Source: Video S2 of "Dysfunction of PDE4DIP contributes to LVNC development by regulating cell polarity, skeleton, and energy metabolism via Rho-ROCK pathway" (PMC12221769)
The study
The authors compare cardiomyocytes derived from human induced pluripotent stem cells (hiPSC-CMs) of patients with left ventricular non-compaction (LVNC), a hereditary cardiomyopathy, and of normal control (NC) subjects. They also change PDE4DIP levels in rat H9C2 cells and neonatal rat primary cardiomyocytes.

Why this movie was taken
To check the cultured cells used as cardiomyocytes in the study. There are three video files but only two legends, one covering both LVNC and NC hiPSC-CMs and one covering neonatal rat cardiomyocytes. From the file order and the dense cell layer, this is most likely hiPSC-CMs 30 days after the start of induction. Whether they are LVNC or NC is unsure (possibly NC), and rat primary cells cannot be fully excluded. Single panel, apparently transmitted light, with no evident fluorescent marker; the brownish tone is not a reporter. No labels, scale bar or clock are visible; frame interval and scale are not stated. 330 frames.

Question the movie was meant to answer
Does the cell layer show any movement of its own, and if so, where in the field and with what pattern over time?

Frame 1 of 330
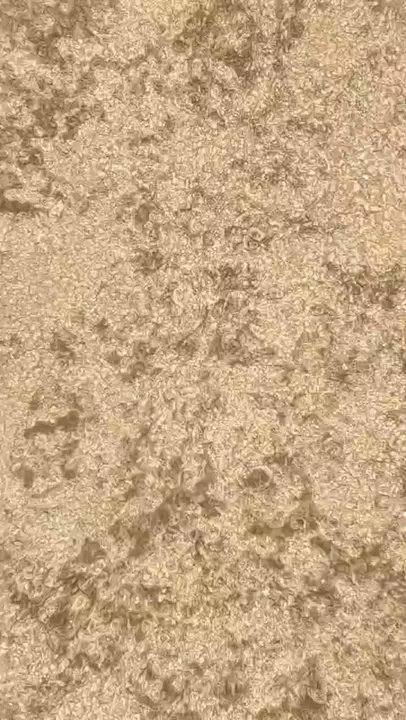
The cells here have grown into a dense, continuous sheet, most likely hiPSC-derived cardiomyocytes about 30 days into differentiation, though neonatal rat cells cannot be excluded. The sheet is uneven: darker, coarser patches, where cells are probably piled up or bundled and scatter more transmitted light, lie between flatter, finely grained stretches. A few rounded, ring-edged bodies sit among them, perhaps loosely attached or dying cells. Without a marker, I cannot tell cardiomyocytes from the non-muscle cells that often persist in such cultures.

In other work, cardiomyocytes of this kind beat without nerves. Membrane pacemaker currents and rhythmic calcium release from the sarcoplasmic reticulum trigger action potentials; calcium entering through L-type channels releases more from the store, and calcium binding to troponin lets myosin pull on actin. Gap junctions pass the excitation on, so a well-coupled sheet twitches together, while poorly coupled islands keep separate rhythms. Relaxation follows as SERCA and the sodium-calcium exchanger clear calcium.

The movie tests whether this sheet moves by itself, where, and how regularly. A single frame cannot show whether the cells are contracted or relaxed, so it establishes only a crowded, connected layer through which a beat could spread.

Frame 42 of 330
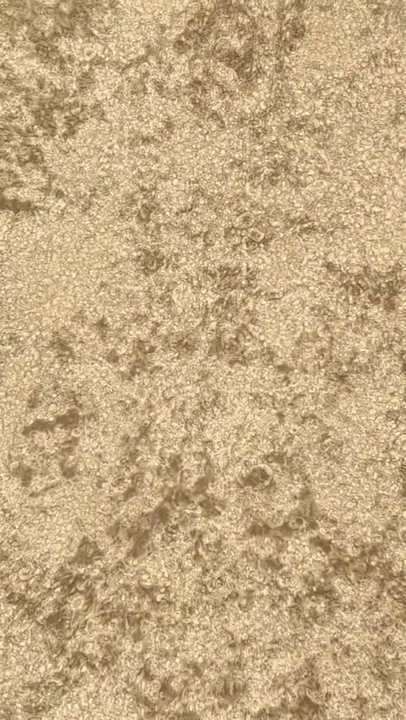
The sheet starts its first beat in this interval, after about thirty quiet frames. From frame 32 the dark aggregate at the upper left slides outward toward the nearby edge of the view, and within about a frame the flat cells between the central strands and the ring-edged body draw together toward a common focus. The ring-edged body and the lower-left ridge follow a few frames later, and at frame 42 the tissue is still contracted. The shifts are small, at most about a tenth of the ring-edged body's width, so they are easy to miss by eye.

The flat cells at the focus are probably shortening themselves, since their neighbours move toward them from all sides. The aggregate may instead be pulled by muscle outside the view. Such a rapid, almost field-wide start suggests that one excitation reached the coupled sheet nearly at once, although transmitted light shows neither voltage nor calcium. Some cells are therefore contractile; one beat gives no rhythm yet.

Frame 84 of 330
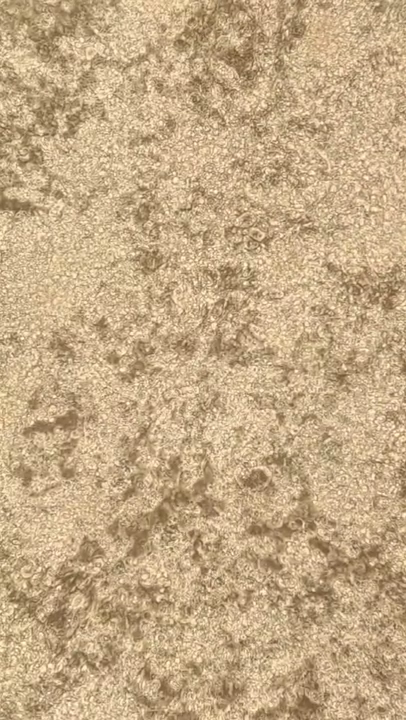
The sheet completes its first beat: it holds its contraction, relaxes and returns to rest. The distortion is greatest around frames 44 to 46, when the ring-edged body and the tip of the thick ridge have been drawn toward the central strands, and the cells around the ridge's pale rounded cell have moved away from them. Most of the recoil comes between about frames 52 and 58, followed by a slower tail to about frame 65. Myosin is then presumably releasing actin as SERCA and the sodium-calcium exchanger clear calcium; the slow tail could reflect late calcium removal or passive recoil.

Displacement stays above half its maximum for about 20 frames, or two thirds of a second at 30 frames per second, an assumed rate. Single hiPSC-derived cardiomyocytes have been measured at roughly 0.2 to 0.45 seconds to contract and 0.2 to 0.6 to relax (PMC3984432), so this timing is plausible for muscle. From there to frame 84 the cells are mechanically quiet, with only a slow drift shared by the whole sheet.

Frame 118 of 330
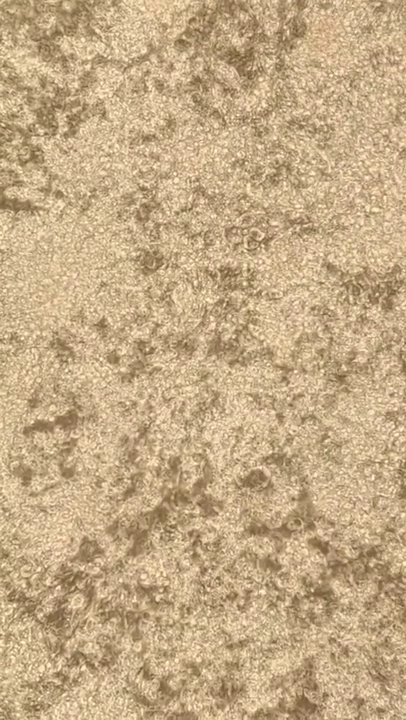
The sheet beats a second time, starting at about frame 94, some 62 frames after the first onset. The order repeats: the upper-left aggregate and the flat cells between the central strands and the ring-edged body move first, while the lower-left ridge reaches half of its excursion about five frames later. The ridge's displacement is as large as the aggregate's, so it takes a full part in the beat but does not lead it.

Maximum distortion comes around frames 106 to 108. By frame 118 most of it has been lost, as expected when falling calcium lets crossbridges detach. The near-identical order suggests that excitation enters by a similar route each time or that the mechanical layout is fixed. Later-moving areas may be excited later, contract more slowly or simply be dragged by stronger neighbours; displacement alone cannot separate these. At 30 frames per second the interval would be about 2.1 seconds, or 29 beats per minute.

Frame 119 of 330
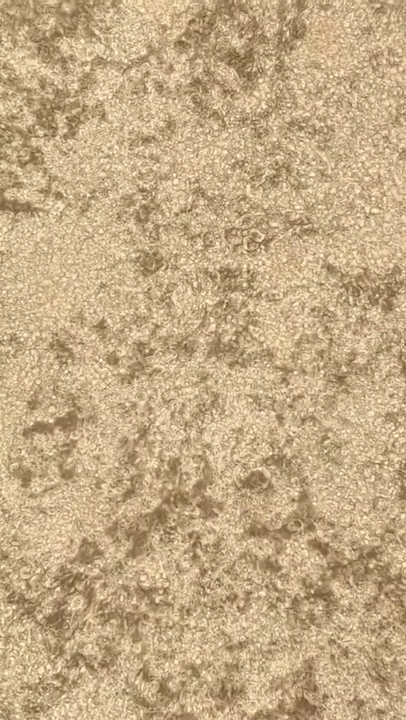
The sheet is in the last part of its second relaxation, with roughly a quarter to a third of the contraction's displacement left. This single step mainly shows something else: the ridge, its neighbouring clump and the ring-edged body all shift together by a fraction of a small cell's width. Cells pulling on one another would move by different amounts in different directions, so a nudge to the dish or camera is the likelier cause.

Fine texture is redrawn across the field at the same moment, which fits image compression and hides the small recoil expected during one frame. The step neither starts a beat nor argues against the contraction and relaxation just seen. Calcium in the muscle cells is presumably near its resting level, with the last shortened regions being stretched back by their anchored surroundings.

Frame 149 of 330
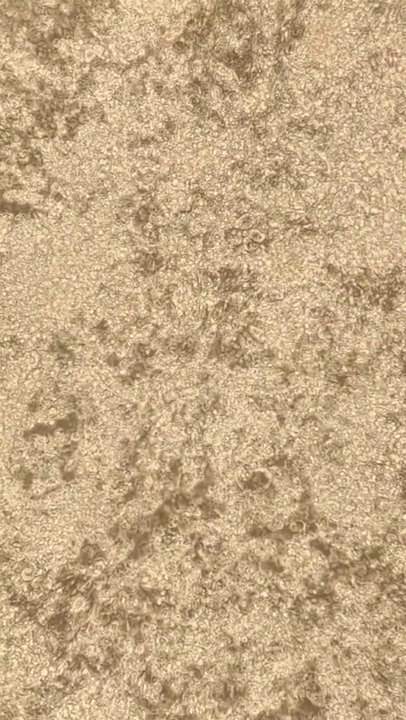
The sheet finishes relaxing by about frame 125 and then rests between beats. Along the lower-left ridge, the dark clumps, pale rounded cell and fine strands keep their spacing; the lasting changes in sharpness are not shortening. A slow rotation moves the whole sheet together and comes from the dish or camera.

This pause is the diastole of the culture. In resting muscle, calcium is low and tropomyosin largely blocks myosin from actin, while pacemaker currents and small calcium releases bring the membrane back toward threshold. Those steps are known from other work and cannot be seen here. Rest between the first two beats lasted about half the cycle, so a silent stretch of this length is expected in a slow rhythm and does not suggest that the cells are non-muscle or failing. No local group twitches out of turn, which would be expected if uncoupled islands were pacing themselves separately.

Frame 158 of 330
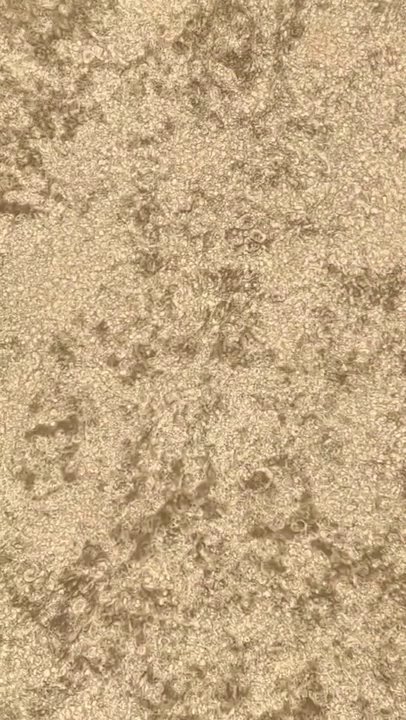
The third beat begins in these nine steps. The sheet rests until frame 155; the upper-left aggregate moves at 156, and at 157 the flat cells between the central strands and the ring-edged body converge on their focus. By frame 158 the aggregate has covered most of its excursion, whereas the pale rounded cell in the lower-left ridge has moved much less. The slight deformation of that ridge is real but not the origin of the beat.

The first motion is also the fastest: actin and myosin engage quickly once calcium rises, and the unloaded slack in the sheet is taken up. The onset again comes 62 frames after the previous one, so the cells now show a regular rhythm over three beats. Two separate early sites appear within about one frame. In other hiPSC-derived cardiomyocyte sheets, excitation spread in one direction while contraction began at several sites (PMC7511828), so early movement need not mark the pacemaker.

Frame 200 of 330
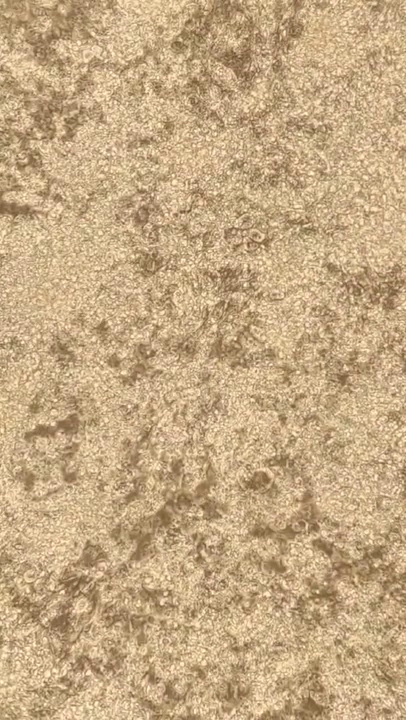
The sheet carries out the rest of its third beat and settles again. The ring-edged body and the tip of the neighbouring ridge are drawn toward the central strands, by about a sixteenth of the body's width, and then return. Distortion peaks around frames 168 to 172, recoils mainly between about 175 and 182, and reaches rest by about 187. The body is probably carried passively on contracting cells, since it keeps its own shape.

Movement is uneven. Cells near the central strands crowd together while those between the lower-left ridge and the dark clump above it are stretched apart, because the clump moves toward the centre and the ridge away. Muscle fixed in a continuous sheet can shorten in one place only by lengthening another, so the stretched cells could be weaker or later-contracting muscle, or non-muscle. This takes in both thick patches and flat areas, so the beating is not confined to the ridge. Its pattern does not tell LVNC from control.

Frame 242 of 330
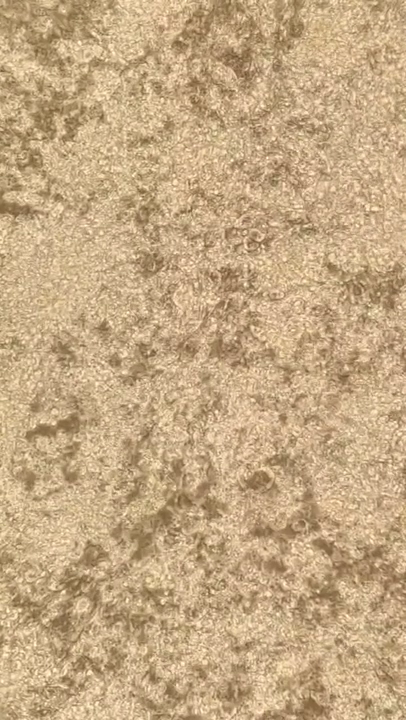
The sheet rests until frame 217 and then gives a fourth beat, again 62 frames after the last onset. The pattern of displacement near its peak is almost the same as in the first beat, with the same cells approaching and separating, so the rhythm and the route of force through the sheet are both stable. Distortion is greatest around frames 230 to 233, and most of the recoil is over by frame 242.

During this contraction the central strands first move toward the ring-edged body's side and then back past their starting place before relaxation. Such a two-step path suggests that the flat cells beside them shorten first and other muscle takes over the pull a few frames later. It could reflect uneven calcium release, different twitch speeds or slow spread of excitation. The softer, tinted appearance at the end is probably compression and is separate from the mechanical recoil. The cells recover fully between beats, which argues against contracture.

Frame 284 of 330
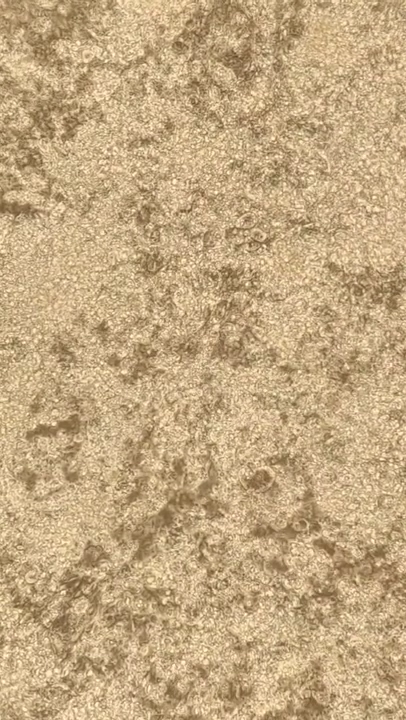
The sheet ends its fourth relaxation by about frame 249, rests, and starts a fifth beat at frame 281. At frame 284, the upper-left aggregate has nearly completed its outward slide and the flat cells between the central strands and the ring-edged body have drawn together, while the lower-left ridge is only beginning its larger movement. The pause between these events shows no independent twitching.

Four successive intervals are now all close to 62 frames, differing by less than about half a frame. If the movie runs at 30 frames per second, this is 29 beats per minute, within the 12 to 66 measured for single hiPSC-derived cardiomyocytes (PMC3984432). Cultured neonatal rat cardiomyocytes beat at about 129 per minute in one study (PMC3440323), so the rate modestly favours human cells, but only if that frame rate is right. Such steadiness suggests one dominant pacemaker driving coupled cells. External pacing would look the same and cannot be excluded from the images.

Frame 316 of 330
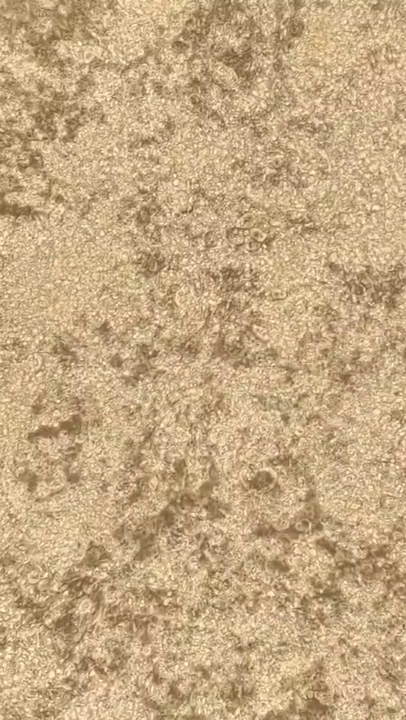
The sheet completes its fifth beat and returns to rest. The lower-left ridge around the pale rounded cell is carried away from the centre, by nearly a tenth of the ring-edged body's width at its outer part, then moves back. Distortion is greatest around frames 292 to 296, recoils mainly from about 299 to 306, and has gone by about frame 312. The altered outline of the pale cell early in this interval therefore coincides with a real contraction, although its apparent flattening may still be partly optical.

The ridge's displacement does not prove that its cells shorten actively. They lie beside a zone that is stretched at every peak, so stronger muscle to the left or below could be hauling them. The ring-edged body and ridge tip are pulled the other way, toward the central strands, in the same beat. The twitch again fills about a third to a half of the cycle and leaves a clear resting pause, in which calcium removal would be completed and the cells recover excitability.

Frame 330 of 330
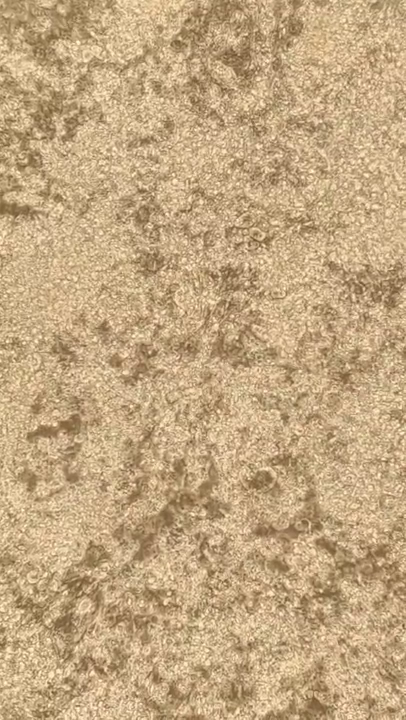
The sheet ends the movie at rest. The aggregate at the upper left, the first part to move in each beat, and the darker clusters beside it keep their spacing; a shared drift and changes in tint are not muscle movement. This quiet is expected, because a sixth beat at the same spacing would begin around frame 343, after the recording ends.

Across the movie I find five beats, starting near frames 32, 94, 156, 218 and 281. Each covers nearly all the field, with the upper-left aggregate and the flat cells between the central strands and ring-edged body leading, and the lower-left ridge reaching most of its displacement later. The cells are therefore mechanically active, well coordinated and able to relax fully. The pacemaker may lie outside the view, and the order of movement mixes active shortening with passive pulling. Voltage or calcium imaging would separate these. Regular beating alone does not distinguish LVNC from control.

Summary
A dense, continuous sheet, most likely hiPSC-derived cardiomyocytes, beats five times between frames 1 and 330. Contractions start near frames 32, 94, 156, 218 and 281, so the period is a steady 62 frames: about 2.1 seconds, or 29 beats per minute, if the movie runs at 30 frames per second. In other work, such cells pace themselves: action potentials admit calcium, the sarcoplasmic reticulum releases more, myosin pulls on actin, and gap junctions spread excitation before calcium is cleared. Here each beat begins abruptly, reaches its greatest distortion after 12 to 16 frames, recoils mainly 18 to 25 frames after onset and ends in a tail of about ten frames. Local displacements are at most about a tenth of the ring-edged body's width, which makes the beats easy to miss. Between beats the cells rest. A slow drift and rotation, and a sudden shared shift at frames 118–120, come from the dish or camera; changes in tint probably come from compression.

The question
Yes, the cell layer moves by itself, across nearly the whole field and with a regular rhythm. The aggregate at the upper left and the flat cells between the central strands and the ring-edged body move first, within about one frame of each other. The ring-edged body, left clump and lower-left ridge gain most of their displacement three to eight frames later. The same pattern returns at the peak of each beat. No travelling wavefront can be resolved: the leading sites start almost together, and later motion may be passive pulling. Electrical origin, cell identity and LVNC or control status stay unresolved, and the images alone cannot exclude external pacing.

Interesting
First, the sheet does not simply shrink. Cells crowd together near the central strands while those between the lower-left ridge and the clump above it are stretched. I am confident of this pattern but not of its cause: the stretched cells could be weak, late or non-muscle. Troponin T and vimentin staining of the filmed field, with calcium imaging, would test this.

Second, contraction begins at more than one place. In other hiPSC-derived sheets, excitation spread in one direction while contraction started at multiple sites (PMC7511828), so uneven excitation–contraction coupling could explain this. Confidence is moderate, because the upper-left aggregate may be pulled by muscle outside the view. Voltage mapping over a wider field at a higher frame rate would help.

Third, the four intervals differ by less than half a frame. One dominant pacemaker and good coupling are probable, but the movie is short. The other two movies of the study also show beating, one mainly in a small island and one at uneven intervals, so rhythm differs between these cultures. Without their labels I cannot link that to disease; longer, labelled recordings at a stated frame rate are needed.

